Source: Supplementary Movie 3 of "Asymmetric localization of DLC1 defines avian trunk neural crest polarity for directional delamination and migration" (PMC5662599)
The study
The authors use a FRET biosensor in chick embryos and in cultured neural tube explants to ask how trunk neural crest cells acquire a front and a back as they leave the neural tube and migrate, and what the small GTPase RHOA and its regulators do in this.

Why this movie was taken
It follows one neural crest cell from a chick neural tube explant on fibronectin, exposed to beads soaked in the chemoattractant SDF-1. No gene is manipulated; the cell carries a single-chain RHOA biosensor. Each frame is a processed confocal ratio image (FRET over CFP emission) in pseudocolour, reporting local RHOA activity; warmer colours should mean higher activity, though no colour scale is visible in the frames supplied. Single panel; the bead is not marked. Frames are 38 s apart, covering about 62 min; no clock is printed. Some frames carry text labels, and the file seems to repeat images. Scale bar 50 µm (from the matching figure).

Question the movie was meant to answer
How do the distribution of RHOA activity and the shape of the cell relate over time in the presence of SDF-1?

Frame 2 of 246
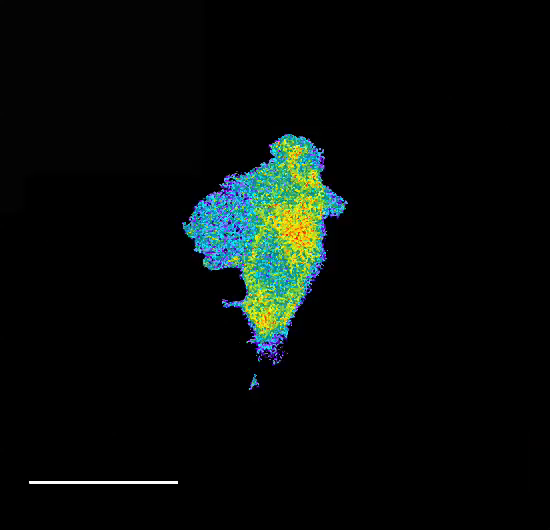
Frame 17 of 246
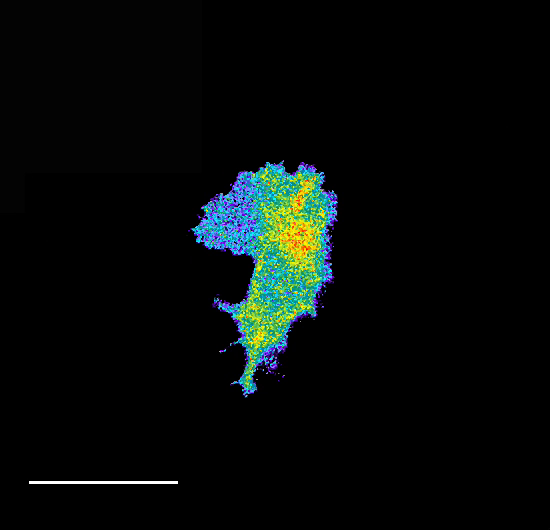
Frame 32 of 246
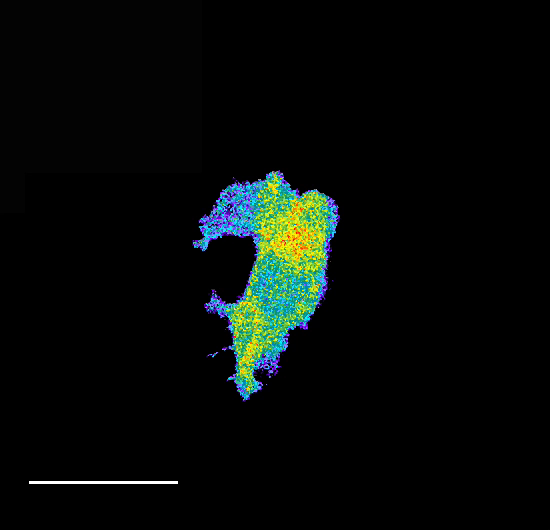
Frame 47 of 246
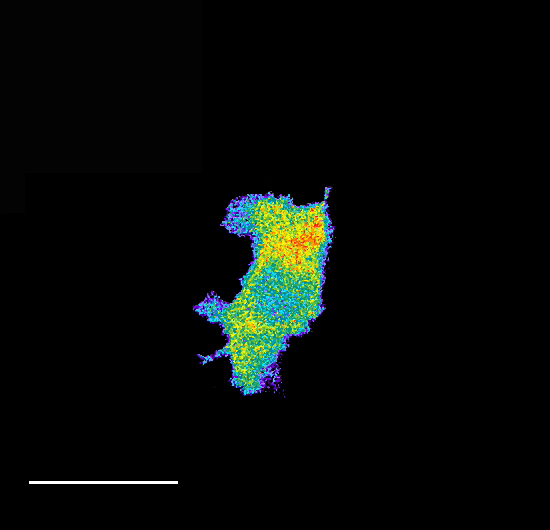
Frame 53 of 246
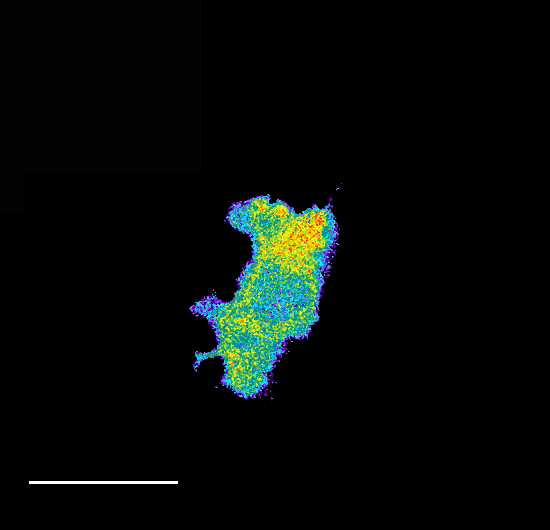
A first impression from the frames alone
The RHOA domain stays nearly fixed on the substrate while the cell reorganises around it. Seen: the centre of the main high-ratio domain shifts only about 5 µm (by eye) from frame 2 to frame 99. Meanwhile the blunt edge retracts about 25 µm onto it, and the putative nucleus moves more than 10 µm away toward the new front. RHOA therefore need not travel to the future rear: the old front collapses onto an existing active site, which then becomes the rear. Inference: the site could be held by stable fibronectin adhesions with bound GEFs, by an anchored centrosome or Golgi, or by an external cue. This differs from the simpler picture of RHOA building up at the front edge and then pushing it back.

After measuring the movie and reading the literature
RHOA zone stays put while one cell reverses
In 1 of 4 neural crest cells measured, the only one that fully swaps front for back, the patch of high RHOA activity moves only about 5-7 µm in the image while the old front retracts about 23 µm toward it; in the other 3 cells the patch moves 19-32 µm, so it is not generally anchored.

One test the claim needs could not be done: no usable fixed point outside the cell exists to exclude stage drift, so 'fixed' means fixed in the image. Only 1 of the 4 cells measured fully reverses, and only that one keeps its RHOA zone in place for the whole movie.

In that cell the blunt front at the top becomes the tail. After inverting the movie's own colour key, the warm zone moves 5.2 µm net (7.5 µm at most) while the cell centroid moves 28 µm and the top edge retracts 22.8 µm. Other thresholds give 5.1-7.0 µm. The nucleus shifts about 11 µm away, by rough tracking. 

Four results limit this. The movie is cut between frames 53 and 54, with a change like that of 20 ordinary frames; the result survives before the cut, 3.5 against 15.3 µm. The hottest pixels overlap little between start and end (IoU 0.23), a new hot spot arises in the corner, and the whole ratio pattern does not stay fixed (correlation 0.75 falling to 0.36). The border to the right is nearly as static: top and left lobes fold in while this side of the cell stays, so no anchor of RHOA itself is needed. And in 3 of 3 other cells the zone travels, 22.4, 22.0 and 31.1 µm. One partial repeat: after its own cut, the turning cell of Movie 2 keeps its zone within 0.6 µm net while the centroid moves 14.6 µm.

In all four cells the zone lies beside the nucleus by eye. It has lower pixel noise than rim or interior, as a bright, thick region would, so part of the contrast may be optical. An organelle could lie there, but nothing is marked.

The paper gives the core: Fig. 1l calls the cell stationary, marks RHOA accumulation at the front and shows this side becoming the back. It plots a ratio (Fig. 1n), not the zone's position. Among the papers opened, the nearest after the source is work on HL60 reversal (PMC8595366); none reports a substrate-fixed RHOA zone during reversal. What is left as new is a displacement measured in one cell.

My reading, about 75% likely for this cell: a pre-existing juxtanuclear RHOA region was left behind as a non-translocating cell redistributed its area, then strengthened as the tail formed. Seen: the positions. Untested: that RHOA drives the retraction, and any anchor.

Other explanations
Probabilities are not exclusive.
1. Specific substrate anchor (adhesions with bound GEFs) or fixed external cue, ~0.13. For: small shift, static adjacent border; near-zero shift late in Movie 2. Against: travels over the full length of 3 of 3 other movies; no marker. 
2. Anchored centrosome or Golgi under the domain, ~0.25. For: domain is juxtanuclear by eye in all four cells and the nucleus moves off it here. Against: no marker; the domain changes shape and its peak goes to the corner. 
3. Thick or bright cytoplasm biasing the ratio, ~0.25 as a contributor. For: low thin rims; pixel noise lower in the hot area (SD 0.12-0.14) than rim (0.19-0.21) or interior (0.17-0.18), ratio-noise correlation -0.29 to -0.78, though colour map or compression could do this; reviewer 1 remarked that RhoA is generally high in the perinuclear area. Against: domain rises ~1.9 -> 2.1. No raw CFP images to settle it. 
4. Stage drift or registration cancelling domain motion, ~0.1. For: no usable fixed point; nothing on drift in passages read. Against: top moves down, left moves inward and right stays still, which no single translation gives. A drift of a few µm stays possible. 
5. RHOA building up at the front edge and pushing it back: against in the first half, domain ~9-12 µm from the nearest edge; for later, a corner hot spot near the edge around frames 50-54.

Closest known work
Nearest: PMC5662599 (source, opened): same cell, same claim that the RHOA-high front side becomes the back. What is left as new is only the measured displacement, in 1 cell. 
PMC8595366 (opened by passages): reversal of HL60 cells in channels with Cdc42 and myosin followed; RhoA/myosin II limits overwriting of the rear. Same: front-back switch. Differs: neutrophil-like cells, no account seen of a RHOA domain fixed on the substrate. 
PMC7380942 (opened by passages): RhoA FRET and model; high RhoA persists at the rear, bursts at the leading edge. Differs: no reversal onto a pre-existing site seen. 
PMC5863766 (opened by passages): rear retraction can start migration through biased myosin II. Differs: repellent cue in Dictyostelium (AX2 cells), no RHOA map seen. 
PMC3522601 (opened by passages): Schwann cells reverse soma translocation after leading-front collapse. Differs: no RHOA imaging seen. 
PMC9179490 (abstract only): centrosome rearward of the nucleus in Dictyostelium; bears on the organelle rival only.

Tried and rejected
Drift fiducial: none usable. Whole-pattern registration went against a strictly fixed map: stage-fixed r fell from 0.75 (frame 17) to 0.36 (frame 100), below the best-shift r each time (0.82 to 0.57); the optimal shift at frame 100 was at the end of the search range, and the script stopped before Movies 1 and 7. Nuclear tracking is rough in Movie 3 and failed in Movie 7 and parts of Movies 1 and 2, so other movies' nuclear values are not used. My A/B ratio, split at the nucleus, rises only 1.04 -> 1.15 with no step at the cut (1.05-1.07), unlike Fig. 1n (about 1.15 -> 1.65); region definitions probably differ, so the suggestion that the plotted step is the cut is weak. Searches for centrosome-rear and optogenetic rear formation gave no direct match.

